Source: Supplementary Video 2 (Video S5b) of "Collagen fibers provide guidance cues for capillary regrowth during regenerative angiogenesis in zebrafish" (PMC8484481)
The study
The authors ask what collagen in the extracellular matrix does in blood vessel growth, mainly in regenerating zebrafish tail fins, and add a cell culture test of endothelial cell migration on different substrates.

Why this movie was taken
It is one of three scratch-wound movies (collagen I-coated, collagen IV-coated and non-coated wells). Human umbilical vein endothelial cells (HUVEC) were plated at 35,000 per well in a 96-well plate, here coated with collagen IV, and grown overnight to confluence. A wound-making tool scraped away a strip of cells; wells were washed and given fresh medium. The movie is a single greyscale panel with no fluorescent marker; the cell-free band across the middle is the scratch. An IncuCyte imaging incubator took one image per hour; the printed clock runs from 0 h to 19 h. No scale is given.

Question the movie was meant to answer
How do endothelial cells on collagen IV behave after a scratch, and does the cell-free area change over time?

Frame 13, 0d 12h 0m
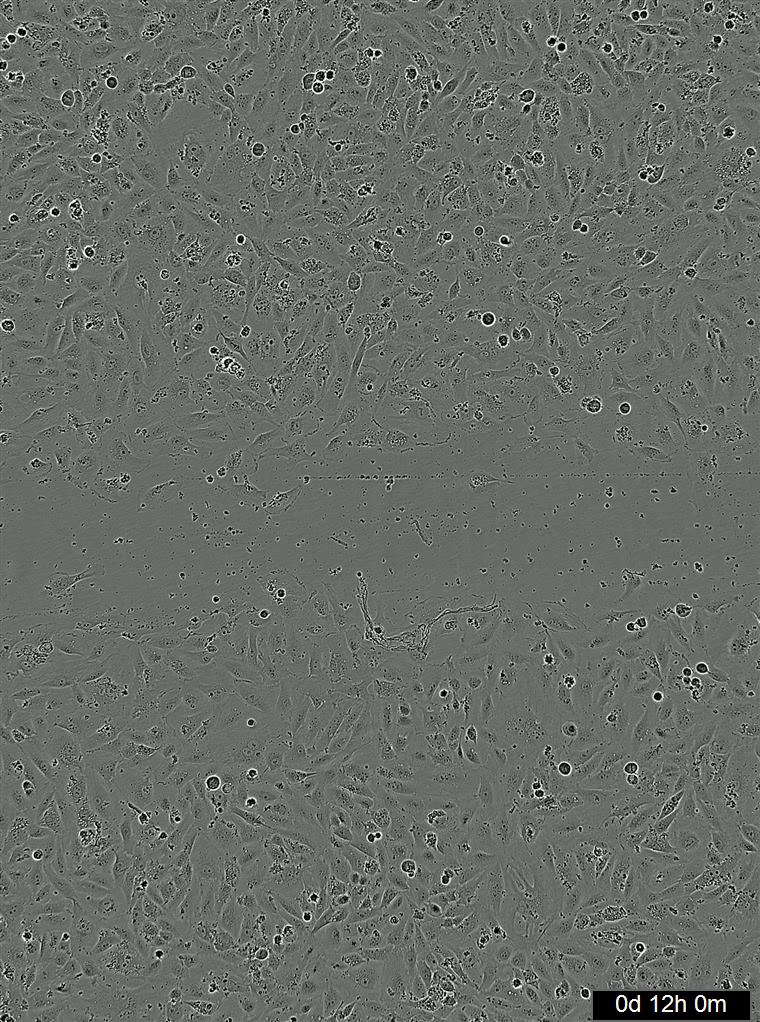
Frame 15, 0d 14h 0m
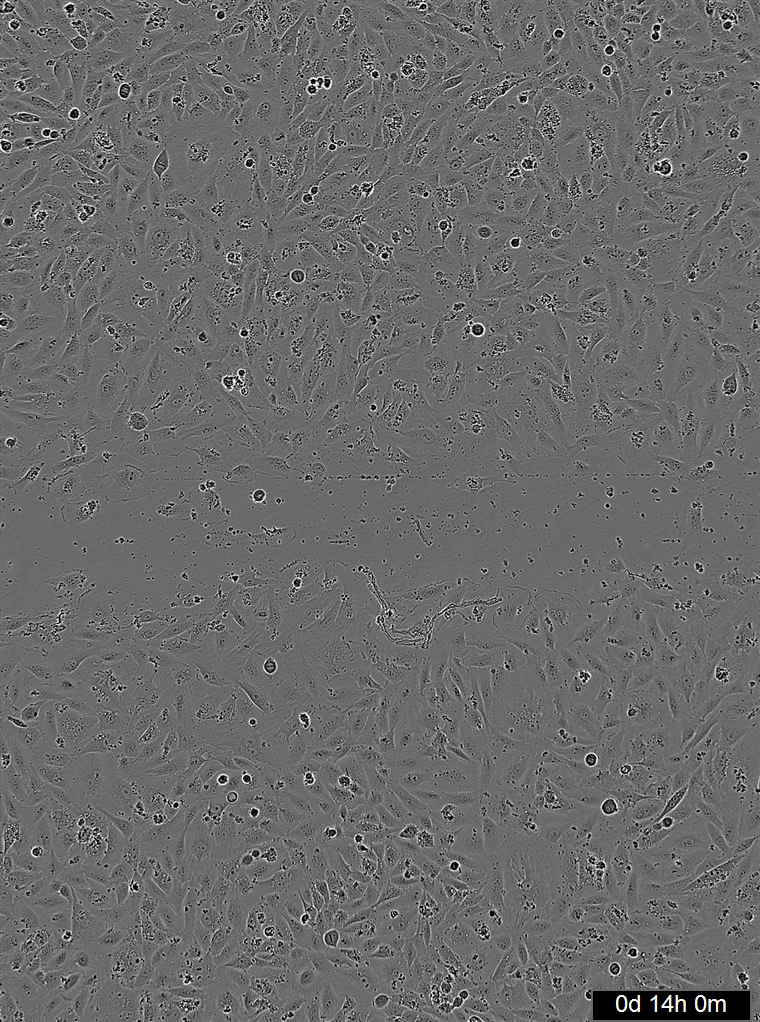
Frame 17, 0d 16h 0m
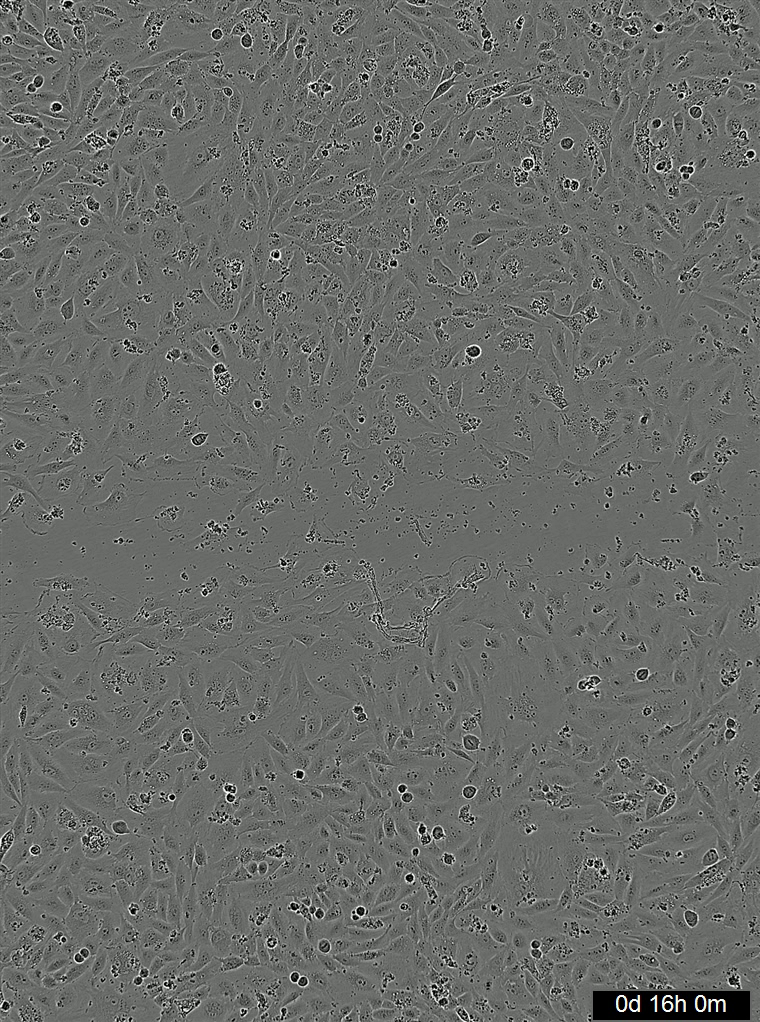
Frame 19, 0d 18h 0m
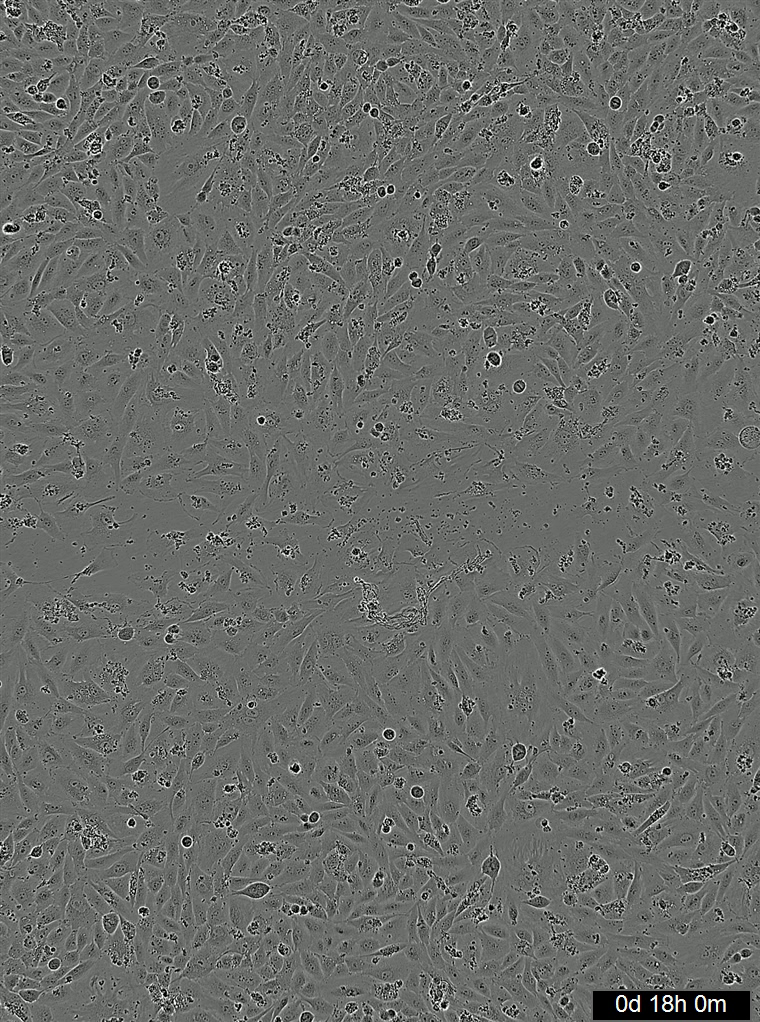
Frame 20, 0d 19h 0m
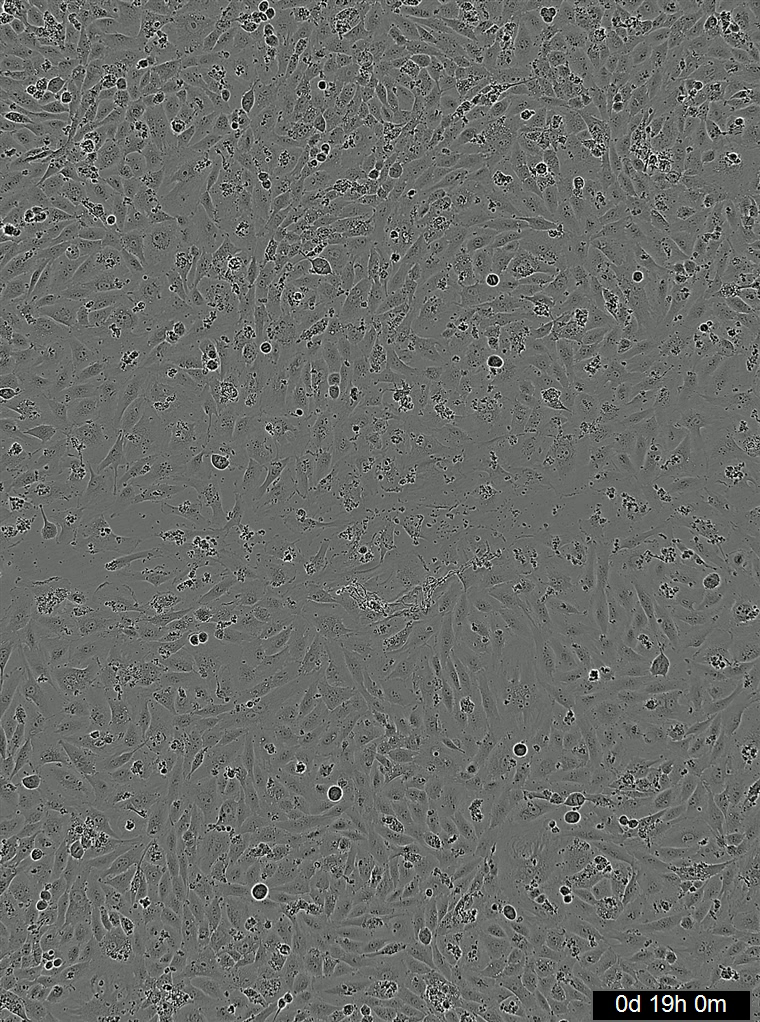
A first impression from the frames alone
Endothelial cell divides without visibly rounding up, giving daughters of different shape. The cell is spread at 16 h, a smooth teardrop that keeps one long tail at 17 h, and two touching bodies at 18 h, one round and one tapering along the old tail. At 19 h there are two slim spread cells lying end to end. Endothelial cells in flat culture are generally expected to round up for mitosis. A division that keeps the elongated shape could pass unequal adhesion, membrane or polarity to the daughters, and recent endothelial work has discussed such shape-preserving, asymmetric divisions during vessel sprouting. Hourly images may have missed a brief spherical stage, so the shape sequence is seen and the asymmetry of contents is only a guess. Other smooth teardrop or spindle cells in the sheets (14, 16 and 19 h) suggest it may not be unique.

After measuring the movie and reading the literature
Some flat-cultured vessel cells round only partly
In three dishes of human vessel-lining cells, at least 17 of 135 dividing cells picked by eye showed a single chromosome plate while still elongated rather than round, and no lasting size difference between daughters was shown.

What could not be tested comes first. Frames are an hour apart and nothing is labelled, so the focal cell's metaphase was not seen, and the contents of its daughters cannot be known.

The sequence itself is real. At 16 h there is a flat cell with an ordinary nucleus. At 17 h it is a teardrop with one long tail. At 18 h there are two touching bodies, one round and one lying along the old tail. At 19 h two slim cells lie end to end. No other cell is seen to enter, drift is small, and the only duplicated frame comes later. These are very probably sisters. The tail keeping its place favours partial rounding, but a brief sphere cannot be excluded.

Other cells give better evidence, because the images often resolve the chromosome plate. Of 135 picked cells with plates or anaphase bars, 98 had an aspect ratio below 1.4: most cells do round, or nearly. The other 37 were elongated (9/32 collagen IV, 7/34 collagen I, 21/69 uncoated). Anaphase lengthens cells normally, so I enlarged all 37. Seventeen show a single plate; twenty show two bars or are unclear, including the most elongated cell of the main movie. The single-plate cells number 2 in the collagen IV well, 3 in collagen I and 12 in uncoated, and 6 of them, none in the main movie, reach 1.6 or more. So partial rounding at metaphase is seen in all three wells, clearly in the uncoated one and thinly in the movie at issue. Picks and phase calls were by eye, the search was incomplete, and there is one well per condition, so these are counts, not rates, and the wells cannot be compared.

Unequal daughters are not supported. The round focal daughter is the smaller at 18 h and the larger at 19 h. Splitting cells at the plate shows no greater imbalance in elongated cells (P=0.17, 0.31, 0.60), though that test is weak. Crowding as a cause is untested: elongation rises with time in one well of three.

The source paper does not report division shape. Its Fig 8 and Fig S6 show wound closure, Ki67 and cell number. Shape-keeping endothelial division is already known as isomorphic division (PMC7619237), which says human endothelial cells in 2D round up robustly. Incomplete rounding on flat substrates is known in HeLa and FAK-null cells (PMC12193269). What is left as new is modest: exceptions to full rounding in untreated, flat HUVEC sheets. Minute-scale imaging with chromosome and membrane labels would settle it.

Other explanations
1) A round stage missed by hourly imaging: possible for the focal cell (about 30-40%). For the 17 single-plate cells, being elongated with a plate argues against it, though rounding later in metaphase is not excluded.
2) Two neighbours, not sisters (under 5%): one isolated cell at f17-18, no incoming cell, abutting pair at f19.
3) Ordinary rounding with retraction fibres: fits most cells (median AR 1.23, 1.26, 1.32) and some near AR 1.4; poorer for the 6 single-plate cells at AR>=1.6.
4) Anaphase elongation: likely for many of the 20 two-bar or unclear cells, possibly including the AR 1.92 cell; not for single-plate cells.
5) Band-pass image look or outline error making false bars or AR: some traces are poor (main #216, other3 #260); not counted in the 17.
6) Dying cell: against, both bodies respread within 1 h.
7) Drift or duplicate frame: excluded.

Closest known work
Nearest: PMC7619237 (opened). Same: endothelial cells, HUVEC included, can keep interphase shape through mitosis ('isomorphic' division). Differs: found in vivo, in 2.5D/3D, or on micropatterns with ROCK or myosin II inhibition; it states human ECs in 2D robustly reach AR ~1 in metaphase. Left as new: untreated 2D HUVEC exceptions, without demonstrated daughter asymmetry.
PMC12193269 (opened). Same: HeLa and FAK-null cells on flat substrates can keep metaphase AR >1.2. Differs: not endothelial, not a wounded monolayer.
PMC4872764 (opened). Same: elongated mitosis and long-axis division. Differs: 3D collagen, cancer cells; calls the mode absent or rare in 2D.
PMC7614879 and PMC7521479 (abstracts only): retraction fibres as shape memory.

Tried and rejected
Closed-rim detectors missed all listed known cells, so their counts were not used. One run returned nothing. The template bank found 5-6 of 9 listed control cells, so the census is incomplete and favours compact outlines. Plate-split ratio sometimes caught edges (main #216, #149). My earlier use of all 37 cells as unrounded metaphases was rejected after enlargement: 20 are two-bar or unclear. Substrate comparison rejected: one well each, eye picks, overlapping intervals (0.14-0.47, 0.09-0.38, 0.20-0.43). Crowding over time: AR rises with time only in the non-coated well (rho 0.38, P=0.001); no trend in main (-0.04) or collagen I (0.01), so not a general support. AR correlates with projected area in main (0.49, P=0.004) and non-coated (0.36, P=0.002), as flatter cells would, but not in collagen I (0.20, P=0.25) (all).

